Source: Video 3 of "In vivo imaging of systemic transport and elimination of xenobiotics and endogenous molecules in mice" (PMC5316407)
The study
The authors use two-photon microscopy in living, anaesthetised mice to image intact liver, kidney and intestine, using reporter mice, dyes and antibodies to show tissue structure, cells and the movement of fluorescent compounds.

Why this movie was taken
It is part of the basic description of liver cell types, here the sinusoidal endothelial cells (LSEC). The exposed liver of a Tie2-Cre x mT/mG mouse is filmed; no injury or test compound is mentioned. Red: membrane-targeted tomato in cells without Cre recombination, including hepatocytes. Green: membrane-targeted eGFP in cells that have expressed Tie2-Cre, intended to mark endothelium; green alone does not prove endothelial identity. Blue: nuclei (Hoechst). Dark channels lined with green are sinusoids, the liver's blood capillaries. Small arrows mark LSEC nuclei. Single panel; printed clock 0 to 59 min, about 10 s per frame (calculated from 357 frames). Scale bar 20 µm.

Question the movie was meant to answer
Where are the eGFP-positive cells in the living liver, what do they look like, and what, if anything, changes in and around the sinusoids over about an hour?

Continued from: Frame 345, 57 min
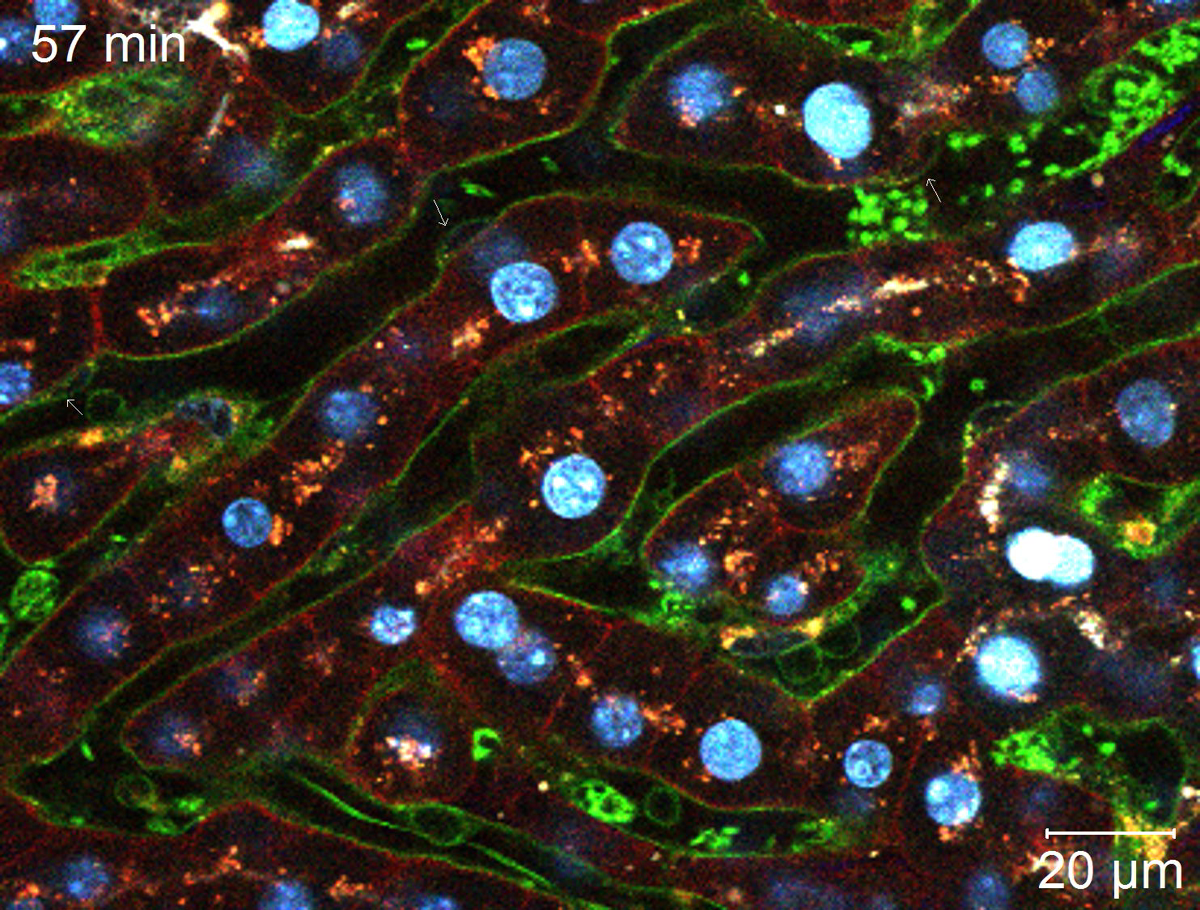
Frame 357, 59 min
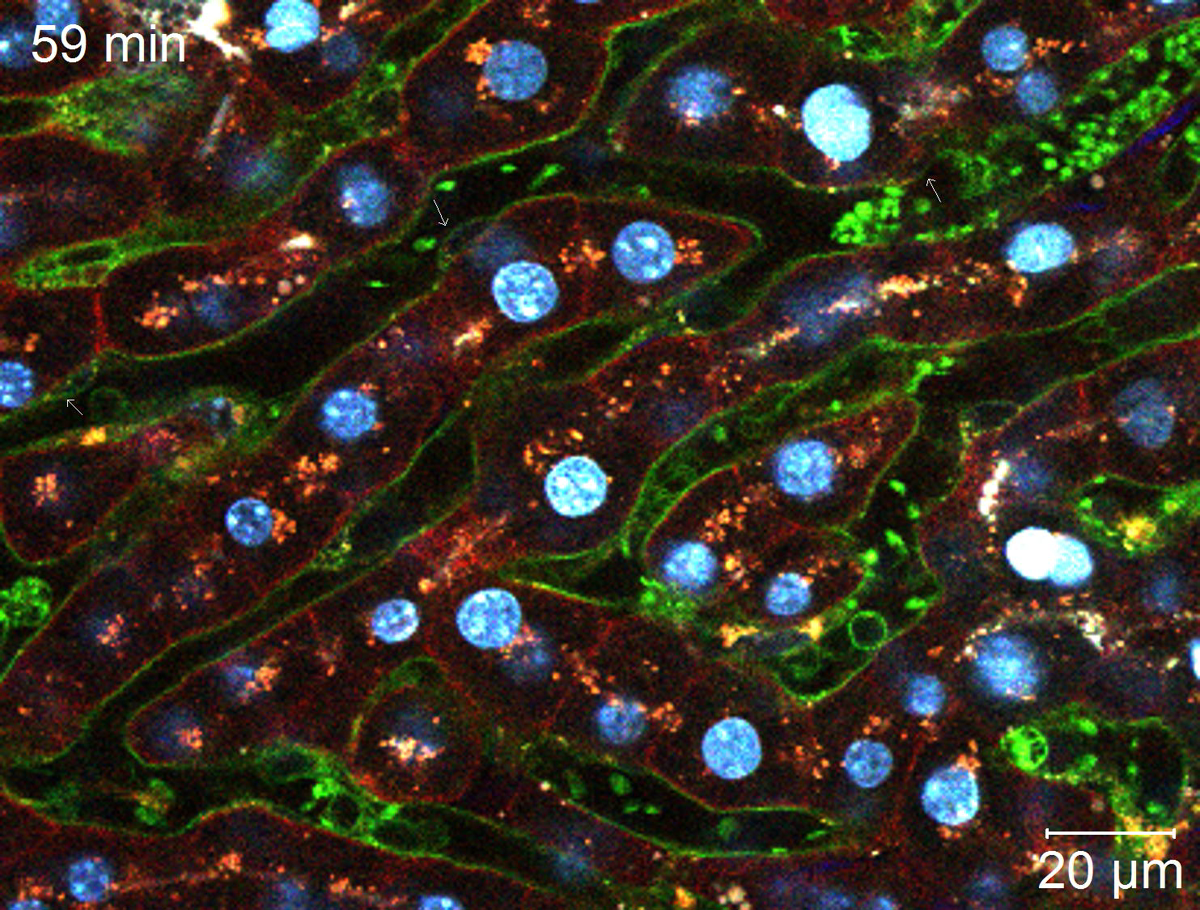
The aggregate opposite the arrowed LSEC nucleus recovers instead of dispersing, so reading its loosening at 57 min as breakup was premature. Its platelet-like grains pack together by about 58 min, loosen again, and leave a smaller cluster, about 10 µm across, at the same site. Held grains are probably being gained and lost there. The large folded cell in the neighbouring mass moves toward this cluster: if it is one cell throughout, it covers about 25 µm in 2 min, with a broad, pale membrane sheet ahead of a brighter body, then blurs. A leading sheet fits a leukocyte crawling among platelets.

In the lower sinusoid, the gapped bright body and its thin-rimmed neighbour part in opposite directions. The rimmed one drifts, then jumps about 14 µm in a single scan and is gone, so flow probably took it. The bright one moves the other way at about 13 µm per minute, apparently against that flow, so it is probably crawling.

At the bend, a bright rimmed cell about 6 µm across arrives within 20 s and stays beside those already held. In the lower-right sinusoid, the leukocyte-like body rounds up. Over the hour, the LSEC lining and arrowed nuclei keep their places, the most obvious movements belong to eGFP-positive bodies in the blood, and the hepatocytes beside the right-hand sinusoid end with very bright nuclei.

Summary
Hepatocyte plates exchange solutes with blood through sinusoids lined by thin LSEC. Over 59 min, this lining kept its course and the arrowed nuclei held their places. Most visible movement belonged to eGFP-positive bodies in the lumen. Streaks that varied between scans suggest perfusion. Bright, shape-changing cells moved at roughly 5-15 µm per minute, sometimes reversing (3-8, 26-39 min), as crawling leukocytes would. Round, rimmed bodies lingered at the bend but could also jump 12 µm within 10 s (16 min).

Platelet-like grains first aggregated in the wide upper sinusoid at 22 min, loosened near 28 min, covered about 200 µm² of lumen at 32 min and were swept away within about 20 s just after 34 min as luminal bodies became streaks. Small clusters passed through the lower wide sinusoid from 35 min and lodged at 40 min. Another mass assembled opposite an arrowed LSEC nucleus at 49-50 min, tightened by 52 min, loosened by 57 min and left a smaller cluster at 59 min. Neighbouring vessels followed different schedules, so local flow and reversible adhesion probably governed them. More lumens held material at the end than at the start.

The hepatocytes also changed, but only locally. Beside the right-hand sinusoid, a probable bile canaliculus lit up in all channels from about 27 min and three hepatocyte nuclei became very bright by about 46 min.

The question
The movie answers this partly. It clearly shows where eGFP lies: along sinusoid walls as a thin, nearly continuous line, lifting over flattened profiles at the arrows (0 min, still recognisable at 59 min), and on bodies in the lumen. The wall's form and position fit LSEC. The authors' legend says platelets and some immune cells also carry eGFP, which fits the grains and the crawling cells, although no marker in the movie identifies any single one. What changes is also clear: the lining stays put while luminal cells and aggregates move, gather and loosen (0, 22, 32, 35, 50, 59 min). Why they gather is not answered. Fenestrae and the space of Disse are unresolved, and focus shifts preclude firm claims about subtle LSEC changes.

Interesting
1. Platelet-like aggregates are absent for the first 21 min and recur afterwards (compare 0, 32 and 59 min). Imaging or surgery may be activating endothelium or platelets. Accumulation: sure; platelet identity: fairly sure; cause: unknown. Label CD41 and fibrin, measure flow, and compare previously unscanned fields and lower laser power.

2. Rimmed bodies about 6-7 µm across persist at the bend, with dark interiors and no Hoechst nucleus. That absence is weak evidence, because the crawling cells lack clear Hoechst too. Similar rimmed compartments fill sinusoids in the authors' LysM reporter film after laser injury, which favours myeloid leukocytes over LSEC blebs; jumps of 12 µm argue against attached blebs. Confidence is moderate. Use CD45 with an endothelial marker, a stronger nuclear dye and z-stacks.

3. A patch of hepatocytes beside the right-hand sinusoid may be injured. One nucleus of a binucleate cell climbs steadily from about 27 min to saturation by 45 min, its partner and the nucleus of a hepatocyte across the glowing canaliculus follow, and seven nuclei elsewhere do not saturate in the same way. Focus adds flicker but does not explain the trend. In the authors' laser-injury film, a nucleus beside the burn brightens similarly. Brightening: sure; injury: moderate; cause, and any link to the platelets in adjoining vessels: unknown. Test with a death dye such as propidium iodide, z-stacks and unscanned controls.

